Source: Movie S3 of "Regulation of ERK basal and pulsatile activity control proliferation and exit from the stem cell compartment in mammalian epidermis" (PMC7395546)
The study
The authors use live imaging of a FRET biosensor to follow ERK activity in single epidermal cells, in cultured human keratinocytes and in the skin of living mice, and ask how it relates to stem cell state and differentiation.

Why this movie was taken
It is the in vivo tail skin recording. The depilated tail of an anaesthetised mouse was held between soft silicon gum sheets under a cover glass and imaged by multiphoton microscopy at the basal layer of the epidermis. Cells express EKAR-EVnls, a nuclear ERK sensor, so each spot is a nucleus. Colour shows ERK activity (FRET/CFP ratio); no colour scale is given, but by the usual convention blue is low and red is high. The text says these mice also carry an Involucrin-tdTomato reporter; the movie legend does not mention it as a displayed channel. Single panel, no treatment stated. Field 332 × 332 µm. Printed clock 00:00 to 01:35, apparently hours:minutes, 20 frames, so about 5 min apart.

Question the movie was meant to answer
What does ERK activity look like in individual basal layer cells of living tail epidermis, over time and across the field?

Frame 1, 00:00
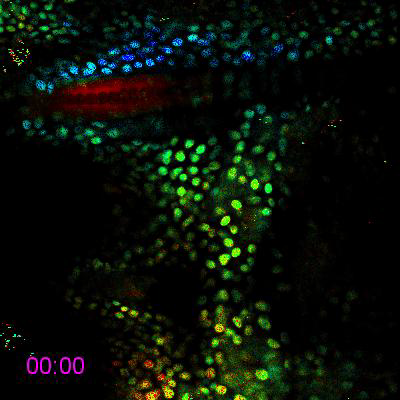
The basal epidermis of the tail is a sheet of keratinocytes attached to the basement membrane, containing the stem cells that divide to renew the skin and feed differentiating cells upward. In these cells, growth factor receptors such as EGFR and adhesion signals drive Ras, Raf, MEK and then ERK, which helps set proliferation and differentiation. Active ERK phosphorylates EKAR-EVnls and raises its FRET/CFP ratio, so each nucleus reports its own cell's activity. In mouse ear and back skin, bursts of ERK activity spread radially between basal neighbours (PMC4337632); this movie asks what untreated tail skin does.

At the start, ERK activity is already regionally patterned. Cells lining one side of a hair follicle have the lowest ratios, the interfollicular patch beside it is intermediate, and the cells farthest from this follicle include the highest. The rod along its axis, with a segmented dark core, is probably an autofluorescent hair shaft, not ERK signal. A second, fainter pocket of nuclei curving around a dim glow is probably another follicle; its lining cells are intermediate to high, so lining a follicle does not by itself mean low ERK. Adjacent nuclei also differ within regions. The empty areas are probably where the uneven tissue leaves the focal plane, so some nuclei may not be strictly basal, and depth could bias part of the regional difference. One frame cannot separate stable levels from pulses.

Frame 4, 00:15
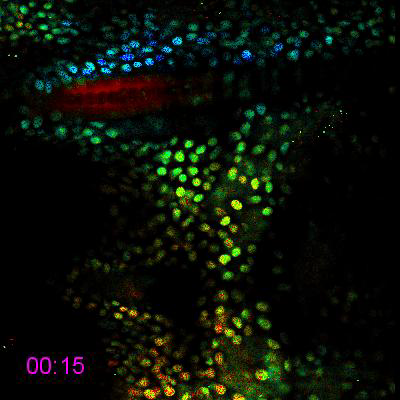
The basal keratinocytes largely keep their ERK ranking over these 15 minutes. Cells along the low side of the follicle stay low, and those farthest from it remain among the highest. This favours sustained regional differences over out-of-phase pulses, although slow pulses are not excluded. Steady activity does not mean an idle pathway: Raf–MEK input and phosphatases probably balance to hold each cell's level.

On top of this, sensor ratios rise modestly through the interfollicular patch and the far region, and most clearly in the cells around the probable second follicle. The follicle's low side creeps up only slightly, and the interfollicular cells beyond it do not change. Within the patch some nuclei climb while close neighbours hardly move, so the rise is uneven from cell to cell. Locally released EGFR ligands or differing receptor sensitivity could explain this. The rise shows no ordered front passing between neighbours, so there is no evidence of a spreading ERK wave yet. A slight focus change or gradual signal loss could contribute to the broader drift.

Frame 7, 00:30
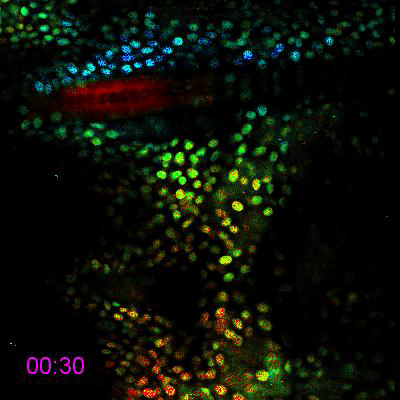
The basal keratinocytes far from the follicle raise their ERK activity further, widening the regional difference. About half of the nuclei there climb clearly, some to the highest ratios, and the interfollicular patch edges up by less. The cells lining the low side of the follicle remain lowest but also creep up slightly, so their stability cannot be used to exclude a general signal drift. The diffuse signal between nuclei in the patch and far region rises too, which fits drift or focus, although it may also contain blurred cells that are themselves responding. Against drift as the whole explanation, the interfollicular cells beyond the follicle's low side stay level.

The rise is spread across the high region with no visible source or travelling front, so it still gives no sign of an ERK wave. If it is biological, a shared input such as slowly accumulating EGFR ligand or the mechanical load of mounting could be driving it, with the follicle-lining cells perhaps less responsive or more strongly restrained by phosphatases. Some patch nuclei remain intermediate beside higher neighbours, so each cell still seems to set its own response within the regional trend.

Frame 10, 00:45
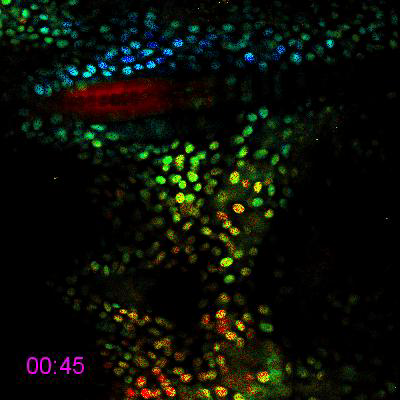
The basal keratinocytes now drift apart in ERK activity instead of rising together. In the interfollicular patch, one large nucleus climbs step by step toward the high end while a close neighbour stays intermediate. Nearer the follicle, one cell also rises as an adjacent one falls slightly. Far from the follicle, about as many nuclei fall as rise, so the shared regional rise has stopped there for now.

The cells along the low side of the follicle slip back very slightly toward where they began, and several interfollicular cells beyond them drop more clearly. Opposite changes in different cells are hard to explain by one sensor-wide drift, although small depth shifts could affect individual nuclei; the tissue has begun to slide sideways by a few micrometres since 00:30, so such shifts are plausible. Each cell probably sets its own balance of receptor input and phosphatase activity around a regional baseline. These changes are small and slow, with no full pulse and no spread from neighbour to neighbour, so the follicle-to-interfollicular difference remains the dominant, stable feature.

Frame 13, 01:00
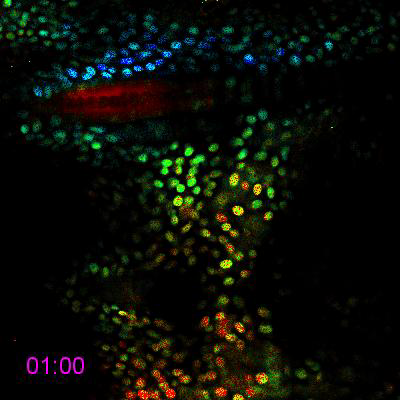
The basal keratinocytes keep their regional ERK pattern through the first hour, while parts of the sheet move in opposite directions around it. In the interfollicular patch, the large nucleus that climbed earlier eases down over successive frames to an upper-intermediate ratio. This resembles a slow, partial rise and fall, and phosphatases may be overtaking Raf–MEK input there. The change is small, and the tissue has slid about 4 µm since the start, so a depth shift could also contribute.

The declines are grouped: the cluster of patch cells nearest the follicle and the cells on the follicle's patch-facing side drift lower together, while the opposite half of the patch edges up. Far from the follicle, about a third of the nuclei rise clearly and almost none fall. The follicle's low side remains lowest. The group near the follicle falls together, with no order from neighbour to neighbour, so there is still no travelling wave; neighbours probably share a local input that is weakening here as it strengthens elsewhere.

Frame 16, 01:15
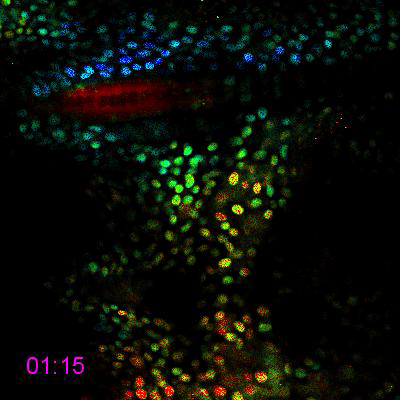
The basal keratinocytes nearer the follicle let ERK activity slip further, while higher cells a few diameters away in the same interfollicular patch hold theirs, so the split within the patch sharpens. On the side of this cluster away from the high cells, two adjacent nuclei step down over successive frames, one of them approaching follicle-like ratios, and about a third of the cluster declines clearly. The fall is wider than this cluster: both sides of the follicle, including its lowest cells, slip slightly, and so do the cells around the probable second follicle. The large high nuclei beside the cluster stay high, which argues against sensor-wide drift, though a depth change near the follicles could contribute.

Because so many cells fall together, they may share a weakening input, such as less available EGFR ligand. No front crosses the cluster, so this is not a wave. Far from the follicle falls outnumber rises, but most cells remain high, and the first follicle's low side stays lowest. The regional baselines have now outlasted these individual changes for 75 minutes, with no clear full pulse.

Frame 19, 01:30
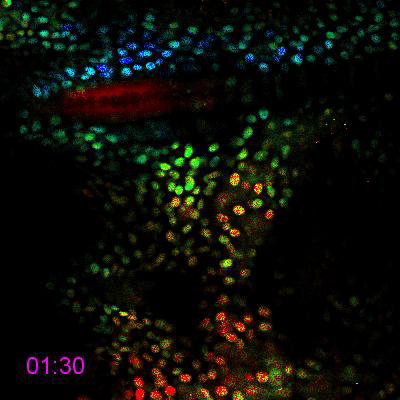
The basal keratinocytes raise ERK activity across most of the field, reversing the recent decline near the follicle. The two neighbours that had stepped down recover, one reaching an upper-intermediate ratio, so the weakening input I proposed was at most brief. The large high nuclei beside them climb further, and many cells farthest from the follicle approach the top of the range, where the display can no longer show a further rise.

Such a broad rise could reflect a shared input, such as EGFR ligand or mounting stress, tipping Raf–MEK activity above phosphatase activity. A small depth shift or sensor-wide drift is also plausible, because cells move together, some abruptly in the last five minutes. The follicle's low side joins in slightly, regaining what it lost in the previous quarter hour, and the diffuse signal between nuclei also rises, so neither argues against a shared shift. Drift alone does not explain the single patch nucleus that falls, or why the same period lifts the patch and far cells most. No ordered front appears, and the regional ranking persists.

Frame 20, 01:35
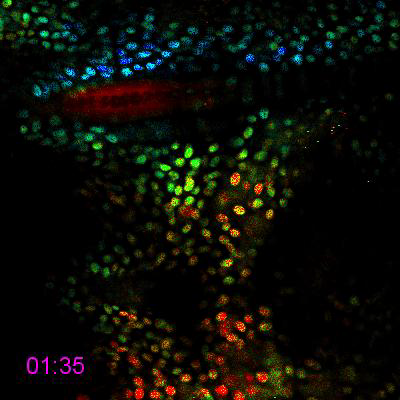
The basal keratinocytes do not continue their broad rise in ERK activity; the regions hold the levels they had just reached while individual cells move in opposite directions. In the interfollicular patch, a nucleus at the edge of the high group and another beside the intermediate cluster fall, while two cells farther from the follicle rise. Far from the follicle, most cells stay near the top of the range. These are single-step changes, close to measurement noise, so I would not call them pulses. The rise has neither grown nor reversed, and five more minutes cannot tell a lasting response from a depth or signal shift that has simply persisted.

The follicle's low side remains lowest, so the regional ranking lasts the full 95 minutes, without a clear wave. Neighbouring cells probably share a local setting of ligand supply, adhesion or phosphatase activity. In tail skin the epidermis next to follicles is interscale and that farther away is scale (PMC3757744), so the regions might match these compartments, but nothing here marks them. The movie cannot show whether these levels determine stemness or differentiation.

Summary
Basal keratinocytes renew the epidermis. Growth factor receptors and adhesion signals drive Ras, Raf, MEK and ERK in them, phosphatases oppose this, and EKAR-EVnls reports the balance in each nucleus. At 00:00 ERK activity was already regional: lowest along one side of the hair follicle, intermediate in the nearby interfollicular patch, and highest among many cells farthest away. By 00:30 the far cells and the patch had risen, while the follicle's low side crept up only slightly. Between 00:45 and 01:15 regions diverged: far cells and the higher half of the patch rose or held, while cells near both the follicle and a probable second follicle slipped, together rather than one by one. A broad rise at 01:30 recovered many of those cells and was held at 01:35.

Overall, nearly all far cells and most patch cells ended higher, the follicle's low side ended where it began, and the regional ranking persisted. Uneven ligand supply, adhesion or phosphatase activity probably maintains these baselines. The diffuse signal between nuclei in the patch and far region rose alongside the cells, so focus, signal drift or mounting stress could account for part of the rise.

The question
The movie answers partly. ERK activity differs between neighbouring basal cells and, more strongly, between regions. The same low-to-high order appears at 00:00, 00:30, 01:00 and 01:35. Cells mostly change slowly and modestly, and groups of neighbours often change at the same time. I saw no clear complete pulse and no wave. By contrast, cultured keratinocytes in the paper's Movie S1 pulse plainly over an equal 95 minutes: about 14% showed a marked peak on the display scale, against under 1% here.

In mouse ear skin, a cell's activation during a spreading burst lasts about 47 minutes (PMC4337632), so five-minute spacing should sample a strong one well; 95 minutes could still miss rare or weak ones. No scale calibrates the ratios, and the highest cells reach the top of the display. Some nuclei may lie outside the basal layer. Without a visible differentiation marker, the movie cannot connect ERK level to stem cell state.

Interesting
1. The low-ERK cells form a band that continues beyond the visible hair shaft, with higher cells on both sides, and the first follicle's other side is higher too. Cells around the probable second follicle are not low. This could mark a follicle-side or scale/interscale territory, or a depth difference. I am fairly sure of the pattern, unsure of its identity. Test: stain the same field for keratin 10, keratin 31 and follicle markers, with depth stacks.

2. Two large interfollicular nuclei climb steadily from intermediate at 00:00 to near the top at 01:35, while the cluster beside them stays mostly intermediate. They may be entering a different cell-cycle or differentiation state, or lie slightly above the basal layer. The rise is clear, though the diffuse signal around them rises as well; the meaning is a guess. Test: follow them for a day with cell-cycle and Involucrin reporters, in depth stacks.

3. Cells around the probable second follicle rise together in the first 15 minutes, drift down until 01:15 and partly recover. This could be a slow shared ERK change, but these nuclei also brighten as the tissue slides about 4 µm, so some are probably coming into focus. My confidence is low. Test: track them in three dimensions, with an EGFR or MEK inhibitor to define the sensor floor.

